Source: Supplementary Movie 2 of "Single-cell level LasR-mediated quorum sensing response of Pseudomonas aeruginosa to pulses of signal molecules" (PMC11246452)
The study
The authors trap dividing P. aeruginosa in a microfluidic mother machine, add and withdraw the quorum sensing signal 3O-C12-HSL in the flowing medium, and follow the response of single cells and of the population.

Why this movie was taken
It shows one selected growth channel (side channels are about 1.4 µm wide and 25 µm long) during two successive pulses of 1 µM signal. The cells are PUPa3 ΔlasI, which cannot make the signal but can sense it. They carry plasmid pKRC12, in which the quorum-controlled lasB promoter drives an unstable GFP, GFP(ASV); grey level is GFP fluorescence. Before filming, signal-free medium flowed overnight. The schedule is 6 h signal-on, 16 h signal-off, 6 h on, 16 h off, at 30 °C. One image every 5 min; the printed label gives time in hours and signal-on or signal-off. Single panel, channel vertical; no scale bar is visible in the frames supplied.

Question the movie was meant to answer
How does GFP fluorescence in individual cells and their descendants change over time as the signal is repeatedly added and withdrawn, and how do cells and pulses compare?

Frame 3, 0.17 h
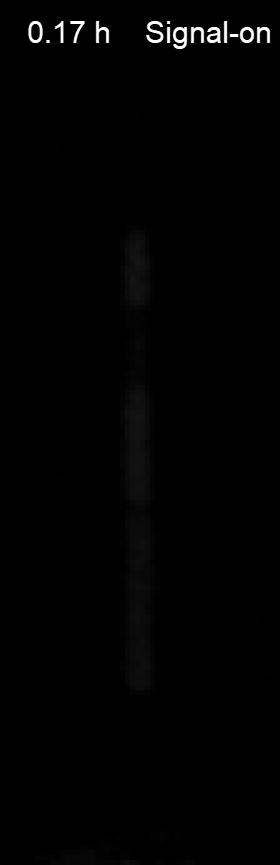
These are rod-shaped *Pseudomonas aeruginosa* cells growing single file in a dead-end channel, where flowing medium sets the signal they receive. Normally LasI makes 3O-C12-HSL, which accumulates as the population becomes dense; the signal binds LasR, and the complex activates genes such as *lasB*, which encodes a secreted elastase. These ΔlasI cells can hear the signal but cannot make it, so the experiment controls the input and cuts the loop by which a cell would raise its own signal. The plasmid's *lasB* promoter drives GFP(ASV), whose tag marks it for proteolysis, so fluorescence reflects the balance of recent synthesis against degradation and dilution by growth. The pulses test how fast cells switch on and off, how much they differ, and whether a second pulse acts like the first.

At 0.17 h the cells have already begun to respond: GFP is barely above background at time zero, rises in every cell by 0.08 h, and is roughly fivefold higher by 0.17 h, though still faint. New GFP needs transcription, translation and maturation, so a rise this early suggests that signal reached the cells before the printed clock began. Only the glow at time zero is likely to be leaky promoter activity plus autofluorescence. Cells already differ: one very dim cell lies between two brighter ones, perhaps reflecting plasmid copy number, LasR level or physiological state.

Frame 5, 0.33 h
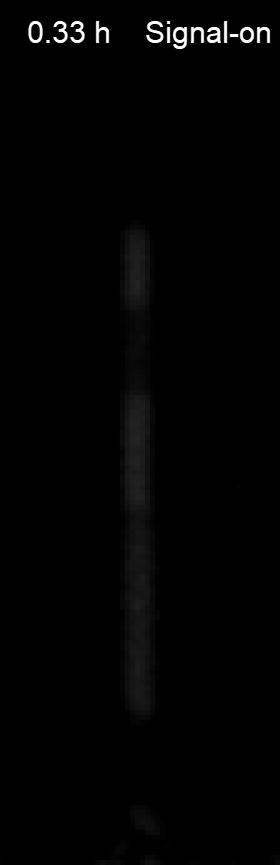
The cells continue to switch on: GFP rises again over ten minutes in every cell of the file, to nearly twice its earlier level, though still faint. LasR with bound signal is probably driving *lasB* transcription, so that GFP synthesis outpaces proteolysis and dilution. The gain is about the same in each five-minute step since the first image, as expected if synthesis is already steady while little GFP has yet accumulated to be lost.

The signal appears to reach the whole file, because cells deeper in the channel brighten along with those nearest the mouth, as expected if a small molecule diffuses 25 µm within seconds. The dim cell also brightens, by about the same fold, yet stays dimmest, which suggests a weaker or later response rather than missing signal; lower plasmid copy number or LasR level could explain it.

The cells also keep growing, pushing the file mostly toward the mouth, so their GFP concentration rises despite dilution. No division is clear.

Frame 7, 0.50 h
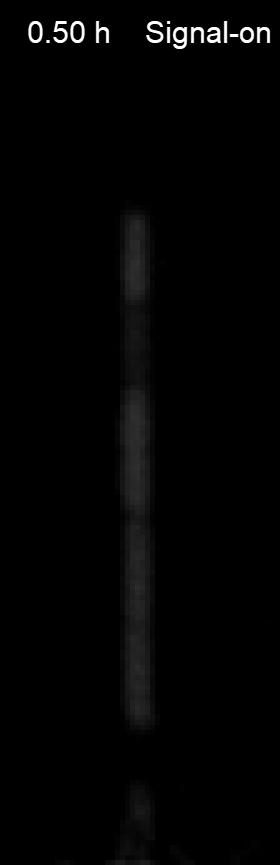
The cells are still climbing early in induction: GFP rises again throughout the file, by about 30–50% in most cells, less than the near-doubling of the previous ten minutes. A smaller fold-change need not mean slowing, since steady synthesis added to a larger pool gives this pattern. Proteolysis and growth should eventually balance synthesis, but no plateau is visible yet.

The dim cell doubles again, gaining about as much GFP as its brighter neighbours, but from a lower start, so it remains near half their level, about where they were a quarter of an hour earlier. That looks more like a late start than a weak promoter response. Its neighbours share essentially the same medium, so the delay is probably internal, through plasmid dose, LasR abundance or physiological state, rather than unequal signal. The group nearer the mouth is now closer in brightness to the cell just inside it.

Growth lengthens the file by about 5%, though brighter ends may exaggerate this, and both of its ends move outward, so the innermost visible cell probably has room behind it. No new division is clear.

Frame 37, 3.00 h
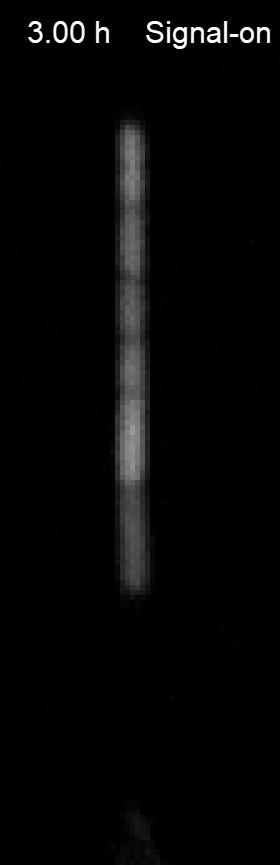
The cells go deeper into induction: GFP climbs steeply until about 1.3 h, then more slowly in the innermost cells, as expected when proteolysis and dilution begin to catch up with *lasB*-driven synthesis. It has not clearly plateaued.

The mouth-side group separates from the file and is gone by 1.00 h, presumably carried off by the flow. The three remaining cells each divide by about 1.75 h, giving six, so induction does not stop division. Their combined length grows about 10% per 25 min at first but only about 4% by the end. Slower growth would reduce dilution and may help GFP keep rising.

The dim cell's two daughters largely catch up with the innermost cells, which supports delayed induction rather than a fixed low plasmid dose. Meanwhile the mouth-side pair, by position sisters, diverge: one becomes the brightest cell, the other the dimmest. Shared ancestry and medium therefore do not fix the response; unequal plasmid or LasR inheritance, or expression noise, could explain it.

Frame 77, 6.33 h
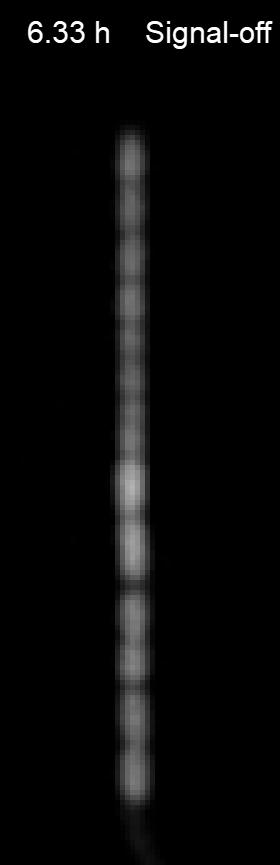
The cells reach a high-expression state and mostly hold it: the inner cells stay level or dim slightly, so synthesis and loss of GFP(ASV) probably now roughly balance. Twenty minutes after the switch to signal-free medium, no clear decay shows. Remaining LasR-signal complex, mRNA and GFP could sustain fluorescence, and this hydrophobic signal may leave membranes slowly.

The brightest cell divides by about 4.1 h, and both daughters remain brightest for the next two hours, so its high state is inherited, perhaps through plasmid dose or LasR. Its dim presumed sister catches up with the inner cells and divides too, so part of that pair's divergence was delayed induction, but a lasting difference in level remains.

Growth differs along the channel. The mouth-side lineage roughly doubles in length, the bright pair gains about 30%, and the inner cells gain only about 20% yet continue dividing into shorter cells. Nutrient or oxygen depletion deeper inside is plausible. Since the slower-diluting inner cells are not brighter, their GFP synthesis is probably lower too.

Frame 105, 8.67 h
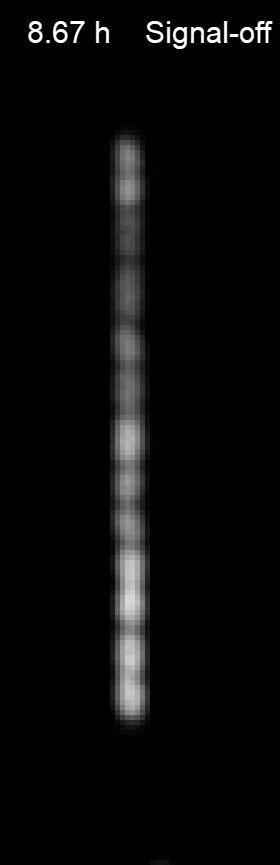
Signal withdrawal has not shut the system off: 2.7 h later, the cells diverge instead of decaying together. The bright pair becomes about a quarter brighter while lengthening nearly 40%, so *lasB*-driven synthesis must still outpace proteolysis and dilution. Leftover GFP alone cannot explain this. Continued LasR activation is more likely, perhaps by signal retained in membranes or desorbing from the device; RhlR, which also activates *lasB* in other work, might contribute.

Several inner cells near the pair also brighten, one strongly after about 7.9 h. Two cells deeper in dim, although the innermost cell brightens and divides. The mouth-side lineage dims before the last of it leaves by 8.67 h, perhaps because faster signal washout or less retained LasR complex lowers its synthesis.

The file lengthens slowly while packed, then stretches in sudden steps at 7.75 and 8.5 h, when all its cells lengthen together as the file slides outward. The growing cells were probably pressed together and relax as the blocked file gives way, so the steps are not bursts of growth. Both bright cells have divided or nearly so. Since dimmer mouth-side cells were lost, the file's average brightness overstates induction.

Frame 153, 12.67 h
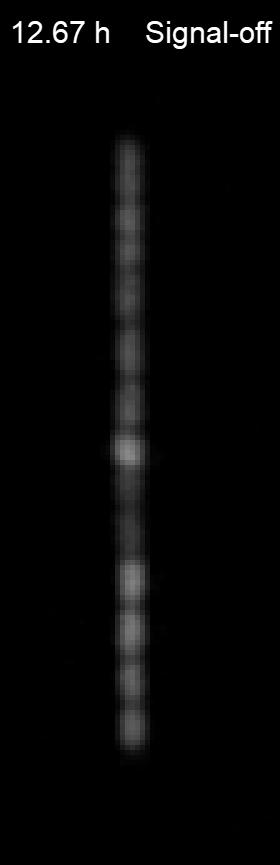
Most cells now dim, from about four hours after signal withdrawal, but growth explains the fall: *lasB* output has weakened rather than stopped. The bright lineage divides and its inner daughters climb to a peak around 9.3–10.7 h, where the display clips; the last dims at the mouth by 11.3 h and is gone by 12 h. The other remaining cells fade to roughly 55–85% of their earlier GFP while the file they form lengthens at least 50%. Dilution alone would leave about two-thirds, so their total GFP hardly falls. In *E. coli*, GFP(ASV) is lost to proteolysis at about 0.7 per hour (PMC3742191); if these cells degrade it at all similarly, synthesis must still roughly replace what is destroyed.

One short inner cell barely grows and ends brightest, while growing neighbours divide and fade. Slow dilution could help preserve its GFP, though a tilted cell would also look brighter.

The bright lineage stayed bright at the mouth, which weakens my explanation of faster washout there; inherited cell state seems to matter more. Because its brightest members were expelled, the file's average falls faster than its individual cells do.

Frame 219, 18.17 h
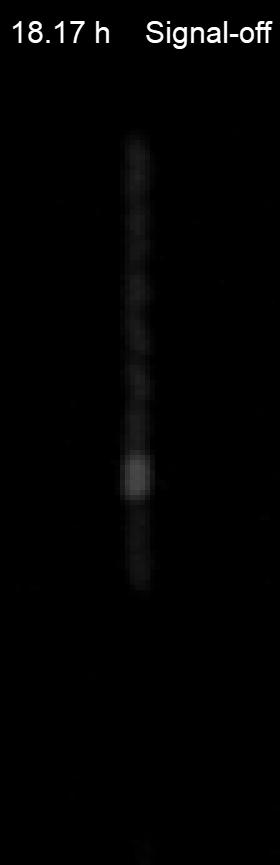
The system carries most cells toward the off state: by 18.17 h, twelve hours after withdrawal, most are barely visible. The innermost lineage lengthens by about two-thirds over these 5.5 h while its GFP falls to about a third. Dilution would leave about 60%, so GFP(ASV) proteolysis now outweighs residual *lasB*-driven synthesis. The shortfall is steepest before about 15 h; in the last 55 minutes cells dim only about 15–20% while lengthening about 10%.

The short bright cell neither lengthens nor loses GFP as inner cells push it toward the mouth. At 15.5 h it slides outward with most of the mouth-side half, lodges near the mouth and is expelled by 16.17 h, still bright. Slow dilution alone is insufficient, since an unstable GFP should decay even in a non-growing cell. Continued synthesis, or weak proteolysis in an energy-poor cell, is more plausible.

The file breaks into groups and only the inner cells survive. A different cell, further in at the time of the slide, now stands out: it hardly lengthens and fades only slightly, while its neighbours fade by half. Switch-off therefore differs between cells, and few survivors will sample the second pulse.

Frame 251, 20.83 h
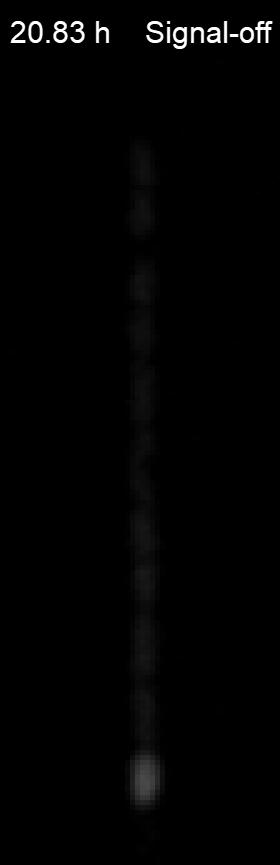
The growing cells keep diluting their GFP, while one cell stays locked at a higher level. Behind that bright cell, the file lengthens by roughly 70% by 20.42 h and about doubles by 20.83 h, though part of the last gain comes from gaps opening between cells. These cells dim by about 40% meanwhile, close to what dilution alone predicts. Residual *lasB*-driven synthesis therefore probably still replaces most of the GFP lost to proteolysis, and the glow has not yet settled at a basal level.

The bright cell neither lengthens nor divides, and inner growth pushes it toward the mouth as dimmer cells ahead leave or fade from view. Its GFP loses only about a tenth in 2.7 h. Weak ATP-dependent proteolysis in a dormant or damaged cell fits this best; sustained synthesis could also do it, but would have to match degradation closely. So its glow probably reports slow GFP turnover rather than ongoing signal sensing.

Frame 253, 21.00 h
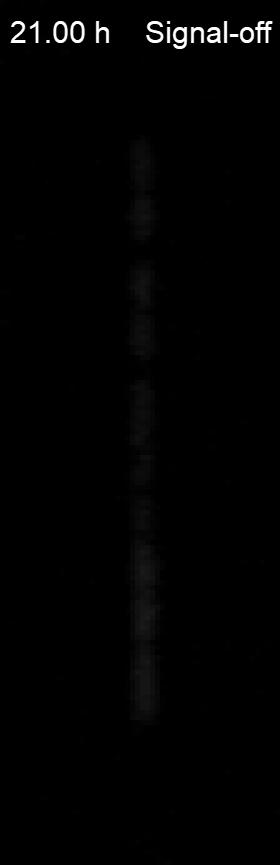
The growing cells have pushed out the bright, persistent cell, so the channel now holds only cells near the off state. Its GFP disappears completely between two images five minutes apart, far too abruptly for proteolysis or dilution. Lysis could also release GFP at once, but the dim cell just behind it appears to be lost too, so expulsion into the flow fits better. The cells left behind shift toward the mouth in the same step, with some gaps between them widening, then barely move over the next five minutes.

The remaining cells show no clear change in GFP. The few nearest the mouth stay modestly brighter than the middle ones, perhaps through inherited GFP or differing basal *lasB* activity.

The second pulse, due at about 22 h, will therefore test this low-expressing lineage. It cannot reveal whether the bright cell was dormant or still making GFP, and its exit lowers the file's average without any cell switching off.

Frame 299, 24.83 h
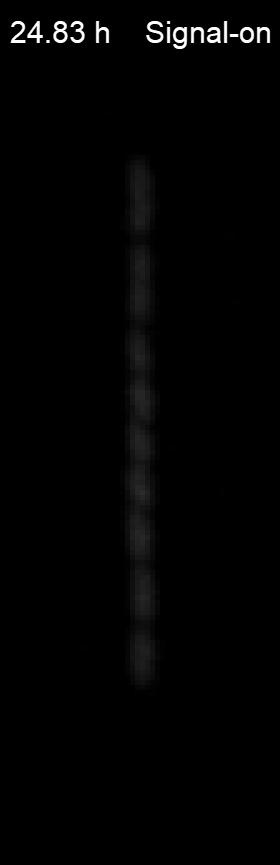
The second induction begins late but in near unison: the labelled signal is on from 22.08 h, yet the cells keep dimming and stay flat until about 24.4 h, then every remaining cell rises about fivefold between 24.33 and 24.83 h. In the first pulse GFP was climbing within five minutes of the clock starting, so transcription and GFP maturation alone cannot explain this lag of more than two hours. Late signal arrival, through tubing or device adsorption, fits the shared onset best. Cells reset to lower LasR might also need longer, but uninduced cells in the companion 10 nM movie respond about 25 min after their label. Because the first pulse was probably already under way at its printed zero, labels cannot be read as arrival times. A similar delivery lag could have contributed to the slow switch-off after 6 h.

Before this rise, GFP falls more than twofold from 21.00 to 24.17 h. The file lengthens about 50% from 21.67 h, so dilution explains much of that, probably with proteolysis.

The brighter mouth-side group is largely lost by 21.67 h. The responding cells are therefore mostly descendants of the dim inner cells, and their levels look more uniform than in early pulse one, with the innermost slightly dimmer.

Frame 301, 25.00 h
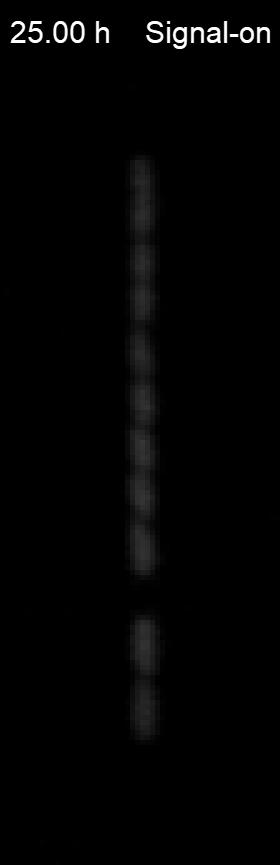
The cells keep building the second response: every cell's GFP rises again over these ten minutes, by about 40%, so *lasB*-driven synthesis still exceeds proteolysis and dilution. This is a smaller fold-change than in the climb just before, but the absolute gain is the same, so synthesis is holding steady while the pool grows. The innermost cells remain slightly dimmer but rise in parallel. That suggests lower output rather than missing signal; reduced oxygen deep in the channel, which would limit growth and GFP maturation, is one possible cause.

Growth and division continue during induction. The connected file lengthens by only a few percent, and the two innermost cells both show a dim band at their middle, probably forming septa.

The two mouth-side cells slip nearly a cell length outward within the last five minutes. Growth is far too slow for this, so flow or sudden loss of wall contact probably moved them. The inner one stays as bright as its relatives; the outermost is slightly dimmer.

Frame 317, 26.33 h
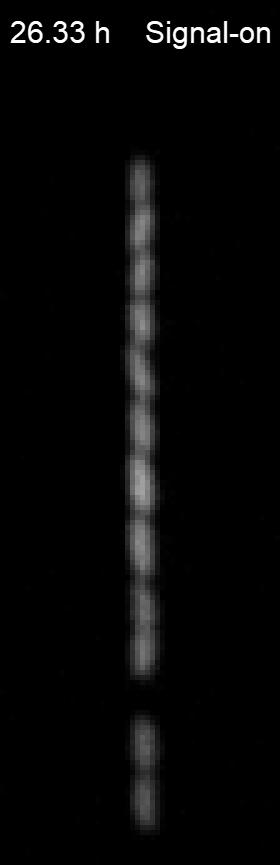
The cells continue the second induction, but output now diverges along the file. GFP rises about threefold in most cells, while the mouth-side cells brighten early and then gain more slowly after about 25.7 h. Those cells grow fastest: the outermost in the connected file and the detached one each lengthen about 40% after 25.42 h and divide by 26.33 h, while the deeper cells gain only about 10–15% over the whole interval. Faster dilution probably slows GFP accumulation near the mouth, though lower *lasB* promoter activity could contribute. The innermost cell grows slowly yet stays dim, so its GFP synthesis is probably weaker.

The septa suspected earlier are supported: clear boundaries now separate the presumed daughters at the inner end. Of the two detached cells, one is gone by 25.33 h, most likely the outer, dimmer one expelled while its brighter neighbour slid outward into its place. The survivor's daughters look similarly bright, as expected when division partitions GFP evenly.

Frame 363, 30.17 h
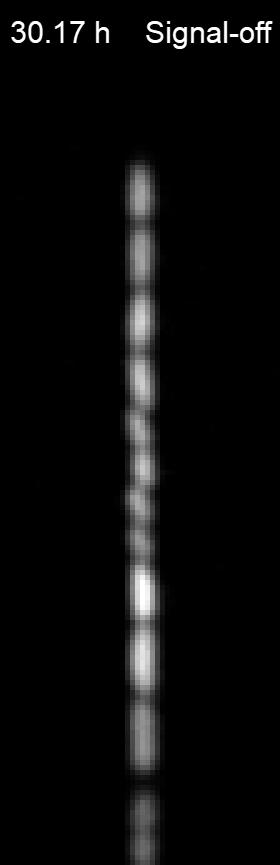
The cells again keep responding past signal withdrawal, as after the first pulse: 2.2 h after the labelled switch at 28 h, most are still brightening. The brightest middle cell divides by 27.58 h, and its two daughters become the brightest in the file, climbing about a fifth further after 28.25 h while their combined length grows about 30%. Synthesis from the *lasB* promoter must still exceed proteolysis and dilution there. Retained or slowly cleared signal is likely, perhaps including the delivery lag suspected at onset.

The neighbouring lineage toward the mouth also divides. Its inner daughter lengthens about 30% yet nearly holds its GFP, while the outer one grows faster, divides and dims by about a quarter, which dilution could explain. The bright pair grows as well, so inherited differences in plasmid dose or LasR probably matter too.

The four innermost cells lengthen by only about 10% after 27.58 h but brighten by 10–30%, so slow growth has not stopped synthesis. The innermost gains most and largely catches up, so part of its weakness was delayed induction. The dimmest, mouth-side lineage is lost by 28.17 h, again biasing the file's average upward.

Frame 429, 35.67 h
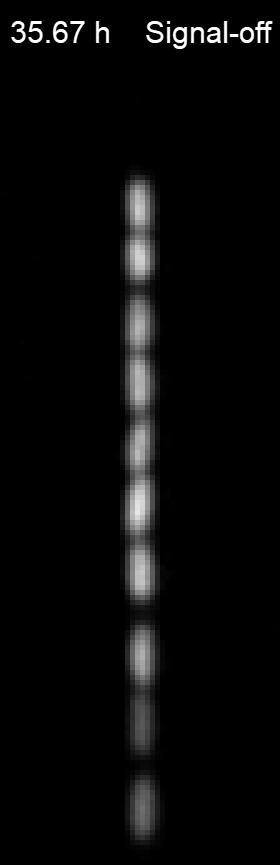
The system still has not shut off collectively 7.7 h after the labelled withdrawal. The four innermost cells each divide once, and their eight daughters are as bright as their mothers or slightly brighter, although the lineage's combined length grows about 70% by 34.75 h. *lasB*-driven synthesis must therefore continue at nearly the full rate, probably through retained signal or persistent LasR complex. These cells' earlier growth stall was temporary.

Cells fade mainly near the mouth, where they grow fastest. The brightest cell peaks around 30.2 h, declines slowly and by about 31.8 h divides into modestly dimmer daughters that are later expelled. Cells that follow it outward lose about a third of their GFP between 32.92 and 34.75 h, but they lengthen by half or more. Their total GFP stays nearly constant, so growth explains the fading and synthesis still matches proteolysis; no extra washout at the mouth is needed.

Position is not everything: one cell is already dim at 31.08 h between brighter neighbours, although it is then growing slowly. The response also outlasts that of the first pulse, when most cells had faded substantially 6.7 h after withdrawal.

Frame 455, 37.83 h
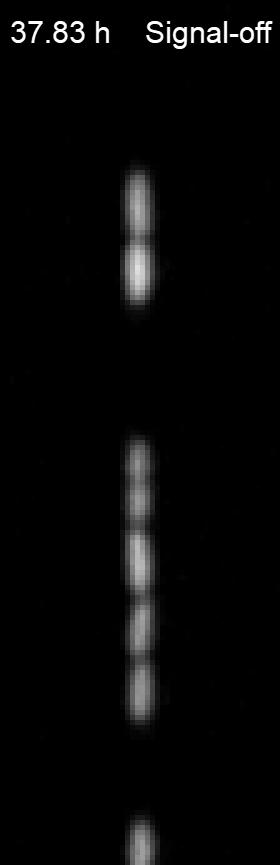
The system begins to turn down beyond the mouth-side cells, but slowly and cell by cell, nearly 10 h after the labelled withdrawal. The innermost cell lengthens about 20% and dims by about 10%, while its neighbour, by position probably its sister, stays bright as it lengthens by nearly a third. Both must still make GFP, the sister more, so unequal LasR, plasmid dose or retained signal could separate them.

Farther out, one of the brightest cells grows about 50% and divides by 37.25 h; by 37.5 h its lineage has nearly doubled in length and dimmed by about 30%. Dilution alone would remove nearly half, so even this fading lineage still makes GFP. Two slower-growing cells between this lineage and the bright sister keep more of their GFP.

The dim mouth-side cells are expelled first, followed by one lineage that divided while fading. The gap beyond the bright sister opens, closes by 37.08 h and reopens, so it is empty space rather than a dark cell. The outer group is probably sliding passively, with flow or pressure, so position partly sets which cells are lost.

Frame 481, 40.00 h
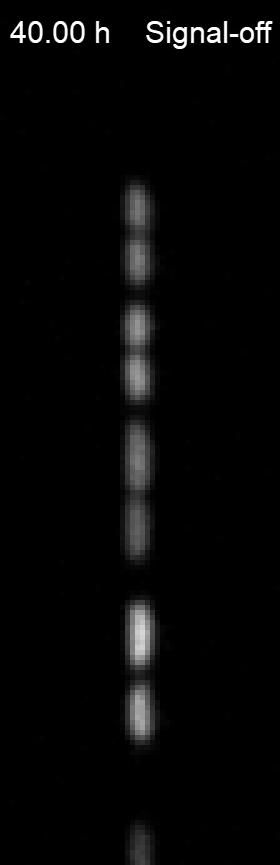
The system turns down further in its growing cells, 12 h after the labelled withdrawal. The innermost cell divides by 38.58 h and its bright presumed sister by 39.25 h; each lineage lengthens about 45–50% and dims by roughly a third by eye. That is near what dilution alone predicts, so residual *lasB*-driven synthesis probably still offsets much of the GFP(ASV) proteolysis. The sister's daughters remain the brighter pair, so the difference is being inherited while both lineages fade.

Two cells farther out hardly lengthen and keep their GFP, one ending brightest. As in pulse one, poor growth and retained GFP go together; weak proteolysis or continued synthesis could explain it. The cell beyond them grows most, divides and fades most, and one of its daughters appears to be expelled.

With bright cells now lying nearer the mouth than most dim ones, growth and lineage explain switch-off better than washout. One cell joins the inner group, then slides back outward, supporting passive movement.

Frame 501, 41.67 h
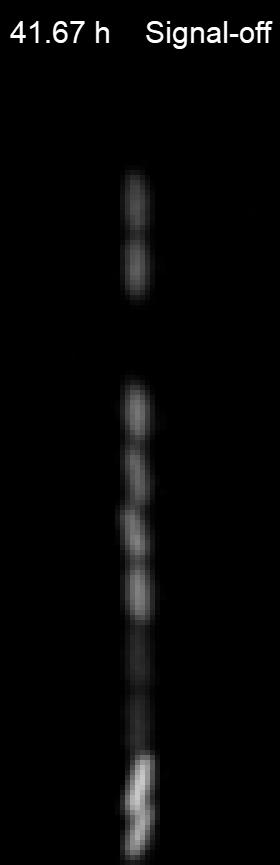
The system keeps drifting toward the off state, but 13.7 h after the labelled withdrawal most cells still fluoresce clearly; after pulse one they were barely visible by 12 h. The two innermost cells lengthen about 15–20% and dim by about a quarter, rather more than dilution predicts, so proteolysis now slightly outweighs residual GFP synthesis there. The neighbouring brighter pair also lengthens and dims by about a quarter, then slides outward away from them by 41.42 h.

Two adjoining cells farther out diverge while both grow and divide. The mouth-side one nearly doubles in length and its daughters lose about half their GFP, slightly more than dilution predicts. The other gains about 60% in length, yet its daughters stay about as bright, so *lasB*-driven synthesis must continue there. Growth therefore predicts switch-off less well than I suggested; inherited LasR, plasmid dose or retained signal may matter too.

The two bright cells neither lengthen nor divide and dim only slightly, again consistent with slow turnover. They slide outward at 40.42 h, lodge obliquely near the mouth and seem to hold the file behind them.

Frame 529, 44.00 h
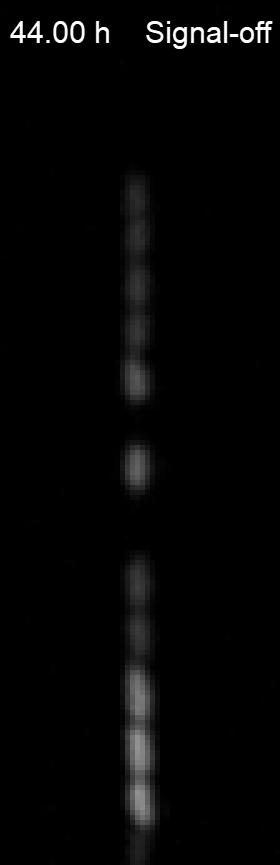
The system ends its second off phase only partly reset: 16 h after the labelled withdrawal, *lasB*-driven GFP still differs between lineages, whereas after the first pulse most cells were barely visible by 12 h. The two innermost cells each divide and lengthen about 40% in total, yet dim by about 40%. Dilution alone would account for roughly 30%, so proteolysis now slightly outweighs residual synthesis there.

Two cells farther out gain about 40% in combined length and one divides, but all three resulting cells stay about as bright. Growth should have diluted them, so they probably still make GFP, with inherited LasR, retained signal or plasmid dose as possible reasons. Farther in, two neighbours each divide, and one pair of daughters stays clearly brighter than the other.

The two persistent bright cells stay bright until pushed out by growth behind them. Only after 43.25 h does the file break apart and slide outward, supporting their role as a plug. Most of the dim lineage behind them leaves too. This single channel cannot show whether slower switch-off reflects the second pulse or which lineages survived.

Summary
*Pseudomonas aeruginosa* cells sense 3O-C12-HSL through LasR, which activates *lasB*. These ΔlasI cells cannot make the signal, and GFP(ASV) reports the balance of *lasB*-driven synthesis against proteolysis and dilution. In pulse one, GFP was already climbing by 0.08 h, so signal probably arrived before the printed zero; it was high by about 4–6 h while cells kept dividing. After withdrawal at 6 h, some lineages brightened further, the brightest until about 9.3–10.7 h. Other cells then faded, by dilution alone until about 12.7 h and faster afterwards; most were barely visible by 18.17 h, and dimming continued until about 24 h. The second signal was labelled on from 22.08 h, yet the surviving lineage responded only after about 24.4 h, then rose severalfold almost together. After withdrawal at 28 h, GFP stayed high past 35 h and fell lineage by lineage, incompletely by 44 h. Much of each cell's fading matched dilution, so synthesis continued for hours. Growth also expelled cells, so the channel's average mixes regulation with loss of lineages. Retained or slowly cleared signal probably sustained the slow switch-off.

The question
The movie answers partly. Single cells and their descendants switch on, off and on again (0.17, 8.67, 21.00, 24.83 and 44.00 h), so the response is largely reversible and repeatable. Individual cells differ in timing, level and decay; sisters can diverge or converge, while some lineages keep their brightness over divisions (8.67, 40.00 h). Pulse two started much later after its label, was initially more uniform (24.83–25.00 h), and decayed more slowly (18.17 versus 40.00–44.00 h), even allowing for its two-hour delay. One channel, with most lineages lost between pulses and no measure of signal arrival, cannot show whether pulses truly differ or why cells vary.

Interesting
Some lineages gained GFP for hours after withdrawal while growing (6.33–8.67 and 28.25–30.17 h). I am confident that synthesis continued, but unsure why. In the companion 10 nM movie, GFP starts falling about an hour after withdrawal and halves within about 2.6 h, so the reporter can switch off much sooner, though growth there also differs. In *E. coli*, active LasR lasts no more than about 20 min without signal once its production stops, and half-activation needs only about 7 nM (PMC3742191). Clearing a 1 µM dose slowly therefore seems likelier than a persistent LasR complex alone; RhlR could contribute. Follow signal washout with a co-flowing dye and, since a dye may not adsorb as the signal does, by measuring outflow signal; compare doses and ΔrhlR cells, and degrade the signal with a lactonase.

Non-growing cells kept their GFP while growing neighbours faded (12.67–16.00, 18.17–20.83 and 37.83–43.25 h); one innermost cell in the companion movie does the same. I am fairly confident of the association. Weak proteolysis in dormant or damaged cells could explain it, making GFP a poor readout of sensing there. Block translation, add a viability dye, and compare a stable fluorescent protein.

The second onset lagged its label by more than two hours, yet cells rose nearly together. The lag is clear; a delivery delay seems likelier than lower LasR, since uninduced cells in the companion movie respond about 25 min after their label. Image a tracer with the signal, alongside a LasR reporter, and vary the off time.

